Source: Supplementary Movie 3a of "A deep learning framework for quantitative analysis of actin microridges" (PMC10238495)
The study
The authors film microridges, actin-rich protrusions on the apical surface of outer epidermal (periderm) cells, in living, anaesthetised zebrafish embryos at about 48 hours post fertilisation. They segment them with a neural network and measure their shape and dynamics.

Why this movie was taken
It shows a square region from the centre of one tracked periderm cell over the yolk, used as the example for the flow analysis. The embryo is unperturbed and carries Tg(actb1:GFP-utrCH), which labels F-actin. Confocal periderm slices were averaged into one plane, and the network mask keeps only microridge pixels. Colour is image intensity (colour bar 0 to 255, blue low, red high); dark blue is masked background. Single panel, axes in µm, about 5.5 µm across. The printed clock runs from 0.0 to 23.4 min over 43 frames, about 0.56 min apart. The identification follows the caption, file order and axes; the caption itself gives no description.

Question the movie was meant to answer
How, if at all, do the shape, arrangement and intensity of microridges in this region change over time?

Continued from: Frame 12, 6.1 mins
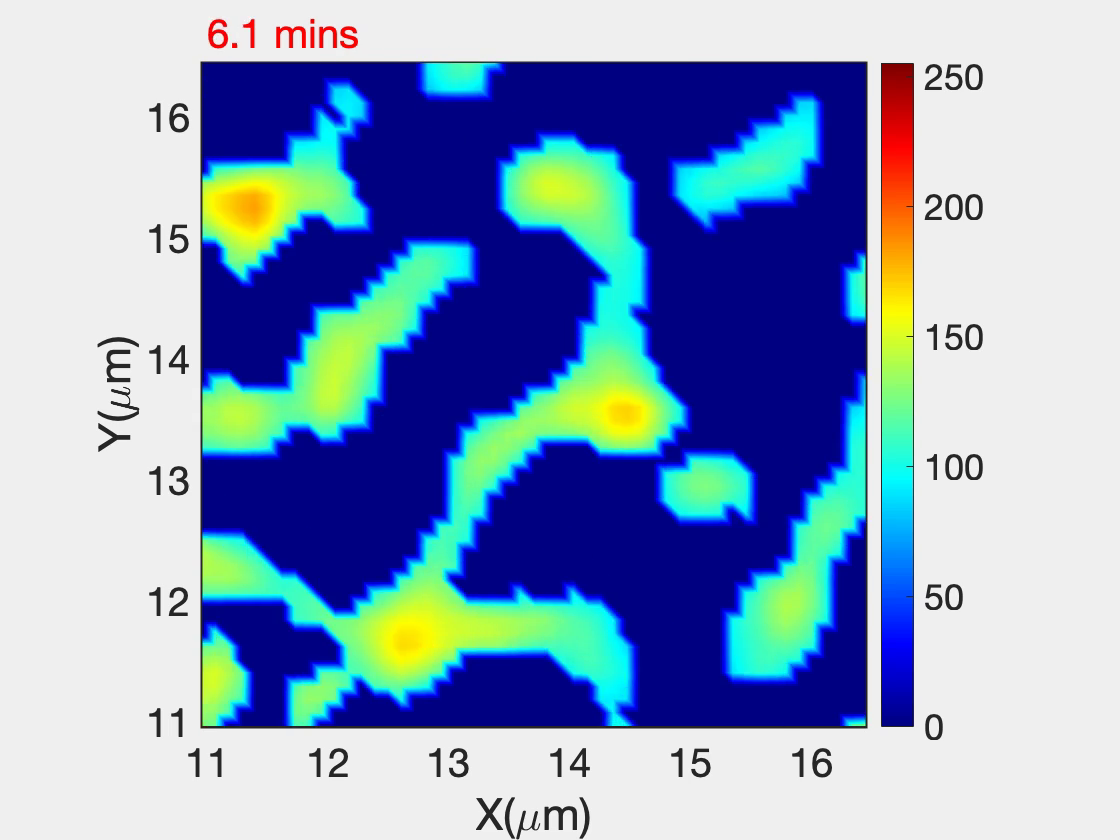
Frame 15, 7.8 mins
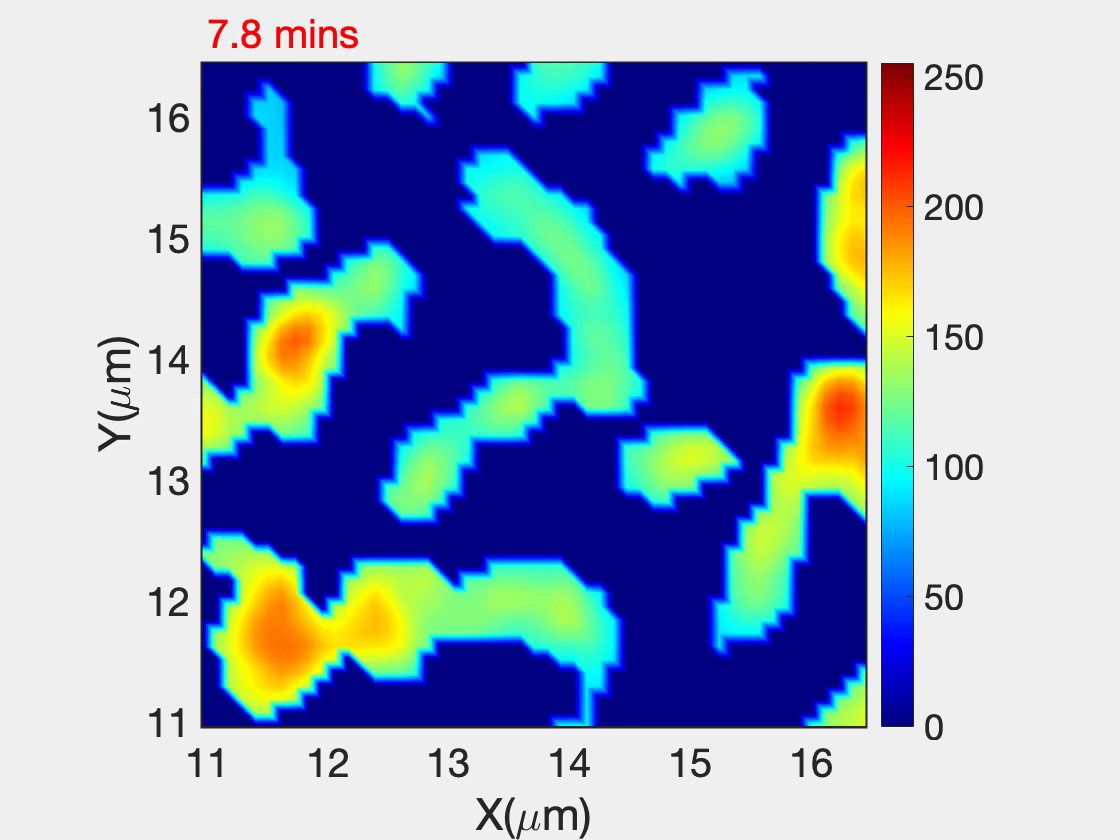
The periderm cell is pulsing F-actin in its lower ridges while keeping one ridge link and repeatedly remaking others. Nearly all ridges read lower at 6.7 min, but the whole cell does too, and relative to the cell the ridges do not dip; that is frame scaling. The pulse that follows is local: the lower junction stays near 1.65 times the cell's typical signal, surges to 2.3 and returns to about 1.6. Its left neighbours have merged two foci into one mass near 195. The left diagonal ridge rose more modestly, from 1.5 to about 1.8, while the long arc stayed near 100 to 125. Local actin assembly or myosin-driven clustering would fit, though ridge height may contribute.

The arc and curved ridge remain joined although their junction fell from about 1.7 to 1.1 times typical, so a link does not need dense actin to persist. By contrast, the curved ridge left the lower mass, rejoined it during the surge, then separated again. The nearby peg briefly linked to the curved ridge's junction, then to the ridge on its other side, and is now alone.

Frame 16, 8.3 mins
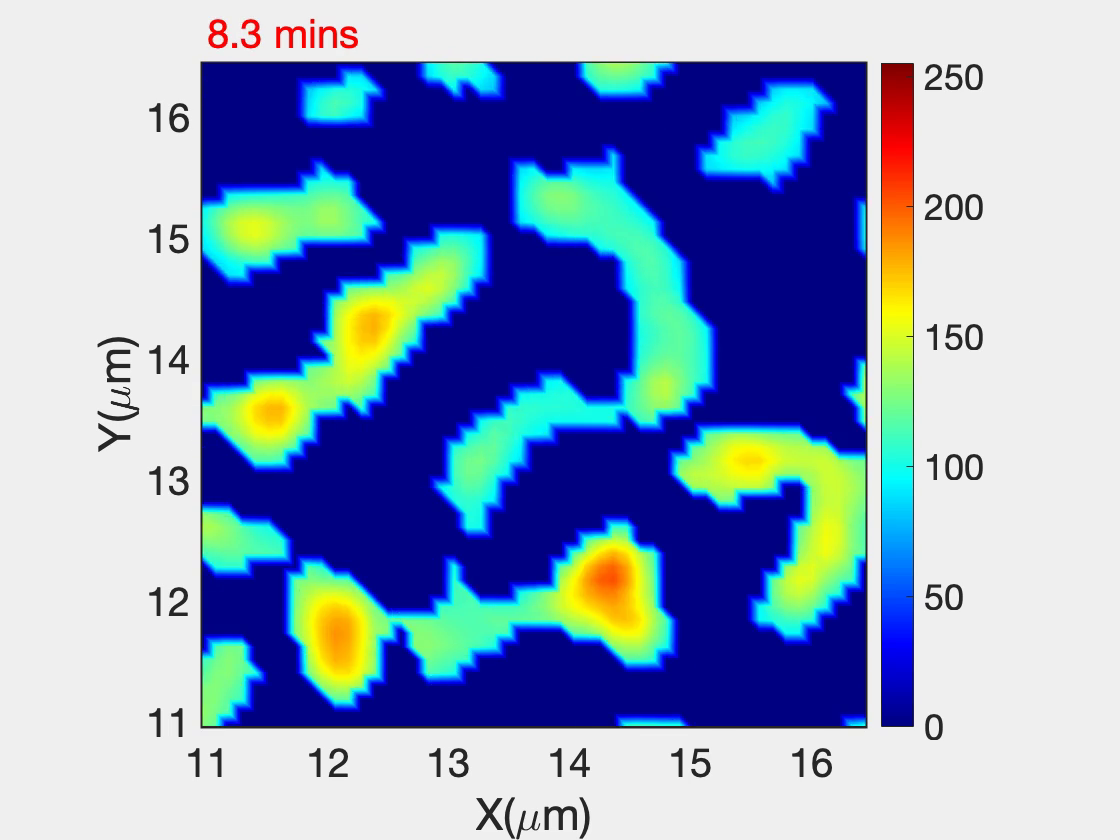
The periderm cell is shifting F-actin between parts of the same ridge while it makes and breaks links. After allowing for a shared shift of about 0.5 to 0.6 µm, probably bulk motion, the lower ridge's former junction falls from about 175 to 125 and its link to the left mass shrinks to a thread at most. Its far end climbs from about 140 to 205 and compacts. Opposite changes within one ridge argue against a uniform focus change. Actin could have flowed outward, but separate disassembly and assembly, or changes in ridge height, would look the same.

The peg has rejoined the ridge on its other side, and a continuous hook of about 145 to 165 replaces the gap, so that link is repeatedly remade. The left diagonal ridge also gains a broader junction with its neighbour. Meanwhile the curved ridge dims to about 105 to 115 and its long-kept link to the arc thins to a narrow neck, though it holds.

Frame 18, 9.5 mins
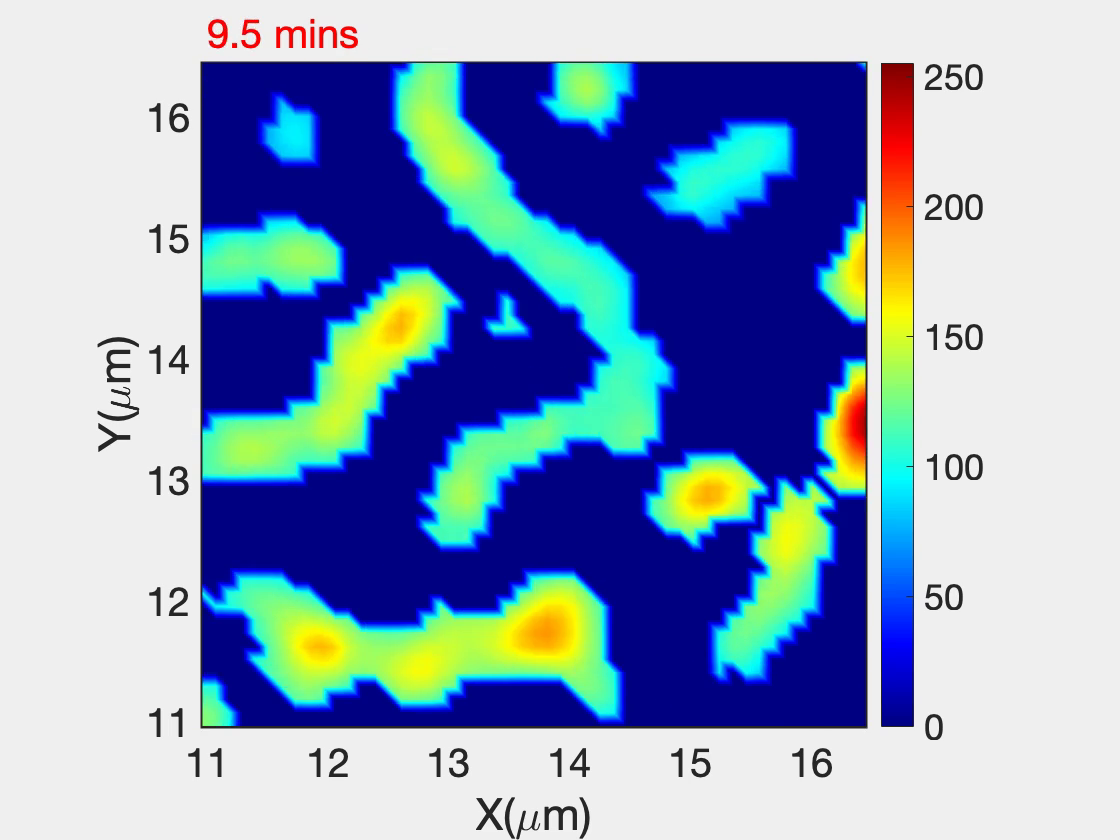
The periderm cell is now joining short ridges into much longer ones, mostly within the last half minute. The arc's upper end first thinned as the ridge above came close. The two then fused while the narrow neck to the curved ridge widened, giving one continuous ridge over 5 µm long. F-actin at both joins is only about 110 to 125, so fusion again needs no dense focus, and the thinning neck I noted earlier was not the start of separation.

The lower complex fused in two steps. Its middle piece left the far end, which fell from about 205 to 150, and joined the left mass. All three then became continuous, with F-actin near 145 to 150 between foci of 160 to 180. Filled gaps fit local actin assembly, probably aided by myosin-driven convergence, better than a mask merger.

Breakage persists: the hook split at its bend, leaving a compact peg near 175. The shared shift of about 0.5 µm in the last step is probably bulk motion.

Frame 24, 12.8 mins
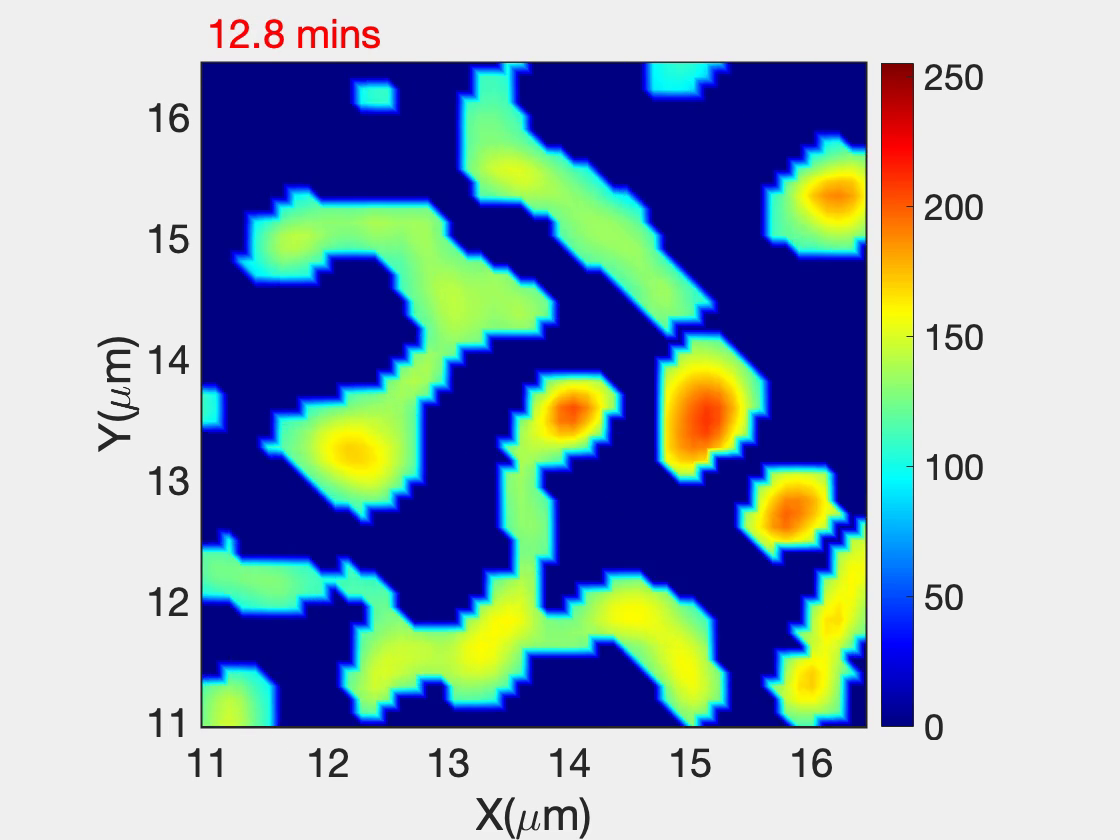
The periderm cell has undone its long ridge and is now concentrating F-actin at several ridge ends. The curved ridge separated within half a minute, so the thinning neck I dismissed earlier did precede a break in the mask, although a weaker band of actin still spans the gap in the unmasked view. The arc thinned to a thread but kept or regained its upper link. A more durable link formed on the left: the diagonal ridge joined the horizontal ridge above, parted, then rejoined as a fork that still holds. The sharp change of layout printed at 11.7 min is not remodelling: that frame closely matches the odd one at 5.6 min and neither of its neighbours, which match each other, so both frames probably come from another part of the recording.

In the last half minute, allowing for a shared shift of about 0.45 µm, the arc's lower end probably parted and compacted from about 125 to 210. The curved ridge's upper end rose from about 105 to 195 while its foot joined the lower complex. That complex reunited as its foci fell from about 180 to 160. Myosin-driven clustering with local assembly could compact the ends, and spreading or turnover could even out the rejoined ridge, though height may contribute.

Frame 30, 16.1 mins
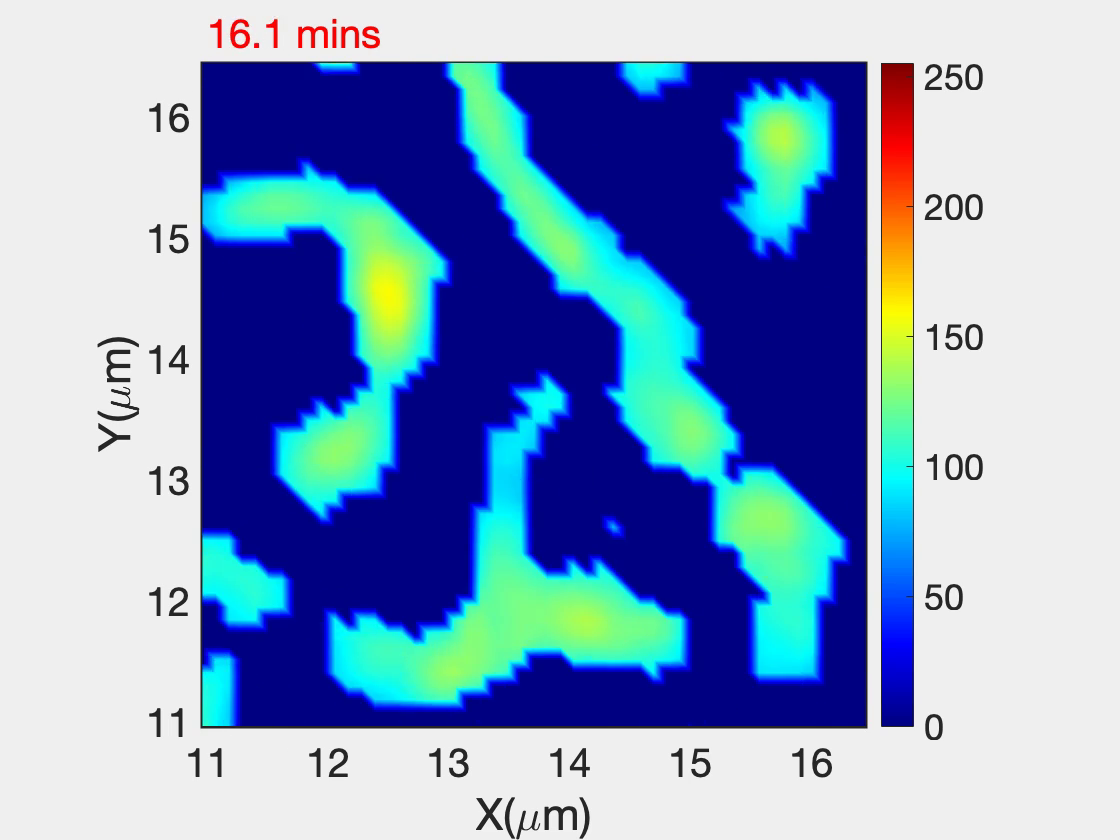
The periderm cell first gathers F-actin into a few compact nodes, then spreads it along longer, more even ridges. The arc rejoined its compacted lower end within half a minute, and that focus fell from about 210 to 115 while the link held. The fork I called durable let go of its horizontal branch in the mask, leaving a dumbbell whose ends rose to about 180; unmasked, that gap kept nearly all its contrast, so this was hardly a break. The upper end then climbed to nearly 200 as it regained the branch and dropped the lower end, which later reattached by a neck.

The lower complex did likewise, peaking near 220 on one side before evening out. Myosin-driven clustering, then relaxation and turnover, could explain this cycle. The general dimming printed around 15.6 min is shared by the whole cell and vanishes relative to it, so it is frame scaling; the loss of bright foci is not, since the brightest ridge signal falls from about 1.9 to below 1.6 times the cell's typical level.

The curved ridge left the lower complex, briefly bridged it to the arc at only about 90 to 100, then kept only the lower link. The arc now touches the former peg, itself fused with the ridge beyond, through a fine contact that may not last.

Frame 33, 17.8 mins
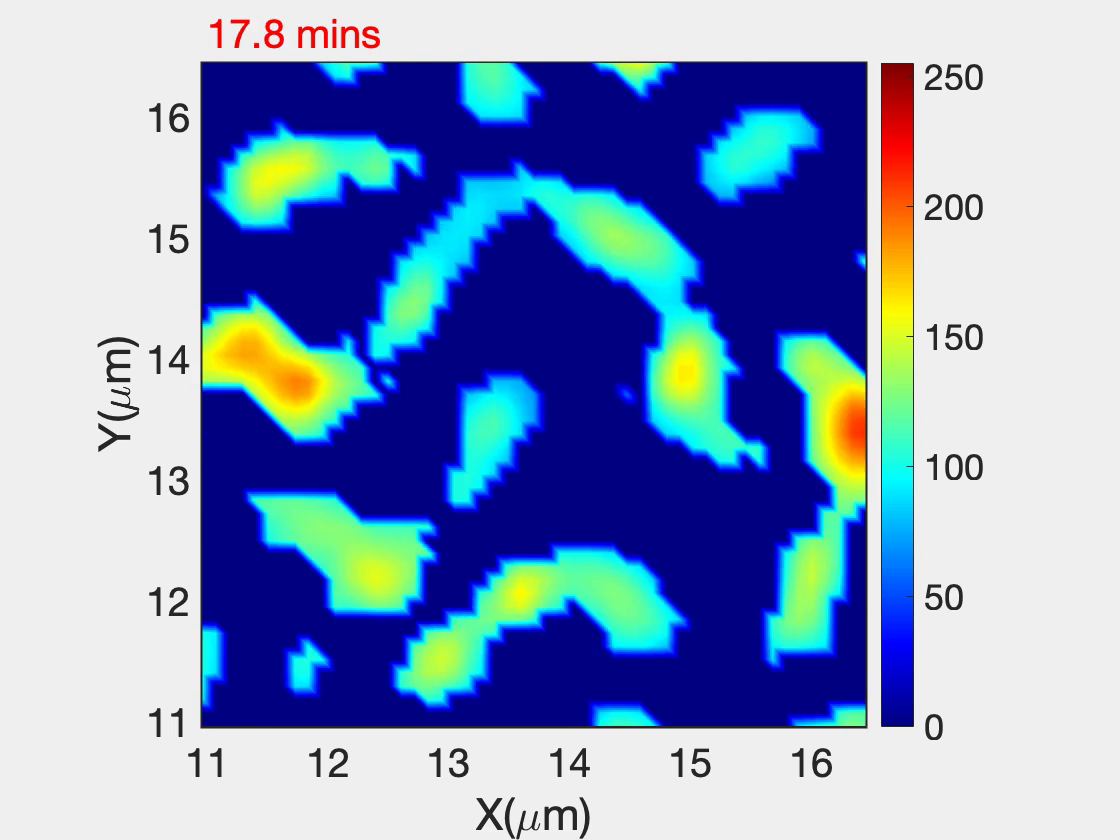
The periderm cell keeps its F-actin fairly evenly spread up to 17.2 min while the contacts around the arc and lower ridges are rearranged. Within half a minute the curved ridge left the lower complex and gained a brief focus near 140. The arc's fine contact with the peg widened as the peg left the ridge beyond, but by 17.2 min the arc's foot had faded from about 1.4 times to little more than the cell's typical signal, and it parted from the peg. The neck between the fork's upper and lower nodes broadened without a clear gain in actin at either node, so links can strengthen without a dense focus. The lower complex first showed foci near 160, then became more even, with its left chain hanging on by a thread.

The abrupt picture at 17.8 min is not a burst of clustering. The ridge pattern of the whole cell no longer matches the previous frame, but it does match the odd frame at 11.7 min, and less closely the one at 5.6 min. This is probably a third frame from another part of the recording, so its split fork, bright foci and limb joined to the arc do not describe what the cell did after 17.2 min.

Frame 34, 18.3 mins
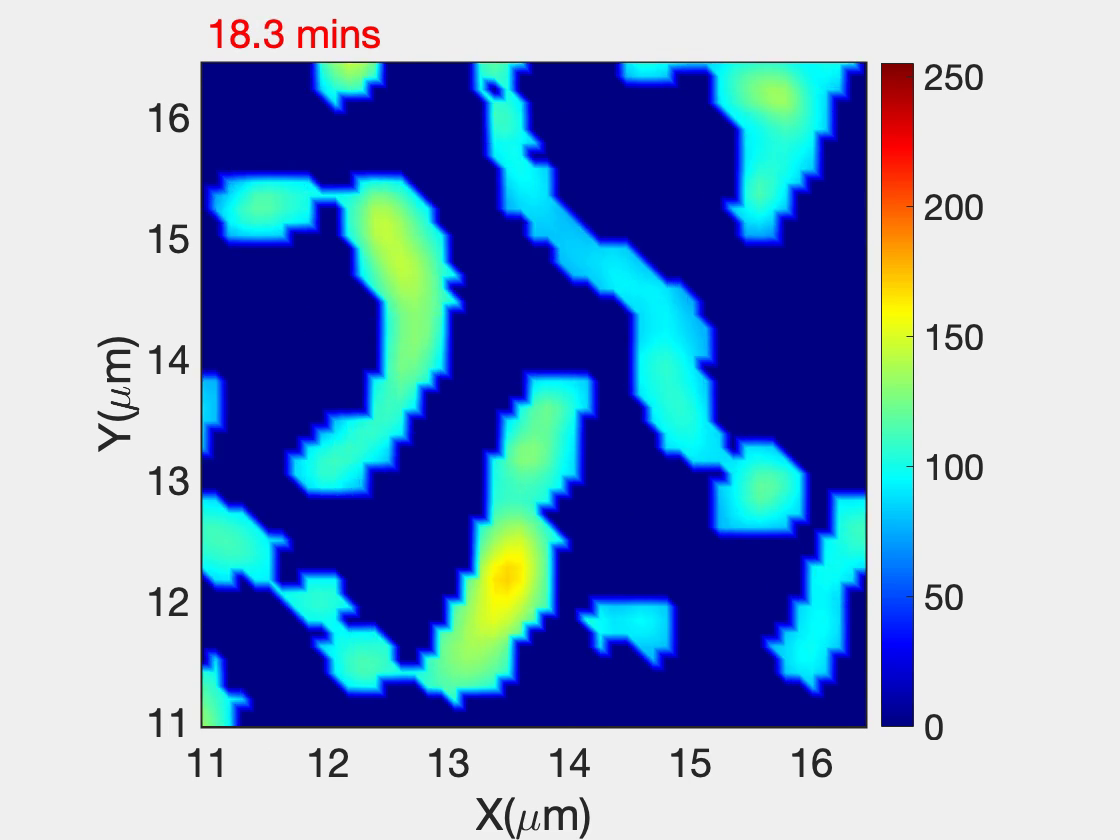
The periderm cell carries on from its 17.2 min layout, which the frame at 17.8 min only interrupted. The three-way split of the fork, the partner swap and the apparent dispersal after it therefore did not happen at this point. Between 17.2 and 18.3 min the pattern barely shifts, by about 0.1 µm or less.

The changes that remain are local. The fork's middle limb gains F-actin, reaching about 1.6 times the cell's typical signal, as its lower node fades and its link to the horizontal branch narrows to a fine neck. The curved ridge has joined the lower complex, whose focus there rises from about 1.7 to 1.9 times typical, while that complex's other arm separates as a faint peg near 95. The arc stays one long ridge at only about 90 to 105, and its foot now touches the neighbouring peg, which has left the ridge beyond. Gains beside losses fit local assembly with disassembly, or flow between segments, better than a uniform focus change, though height may contribute. The long, weak arc again shows that a ridge can persist without dense foci.

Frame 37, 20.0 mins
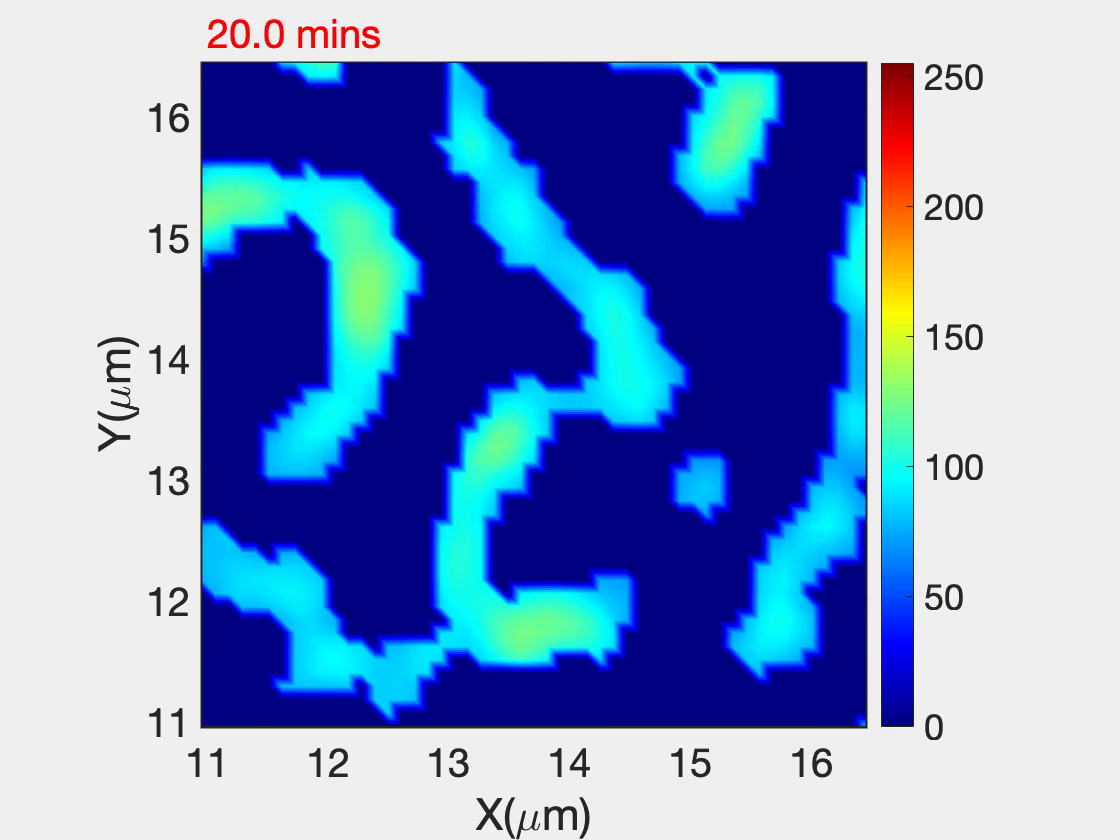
The periderm cell gathers and then evens out its F-actin in the lower ridges, this time ending with more of them linked. The lower focus near 165 first broadened into a mass near 130 and recaptured the faded peg as an arm, so that separation was temporary. F-actin then gathered near 155 in this arm, and the neighbouring chain and lower complex joined through a wide junction that still holds. A separate ridge on the far side condensed to about 190.

In the last half minute nearly everything reads dimmer, but so does the whole cell, and relative to it the ridges as a group are unchanged. Against that level the chain faded from about 1.4 times typical to near 1, and the far-side focus dispersed, while the arm stayed near 1.5. The curved ridge's upper end rose to about 1.45 as it bridged to the arc through weak actin. Together these contacts make one connected network about 9.5 µm long. The arc also regained its upper stretch and dropped the peg beyond its foot, now small and near 80. The new bridge may be less novel than it looks, because unmasked signal between the two ridges was already well above background half a minute earlier.

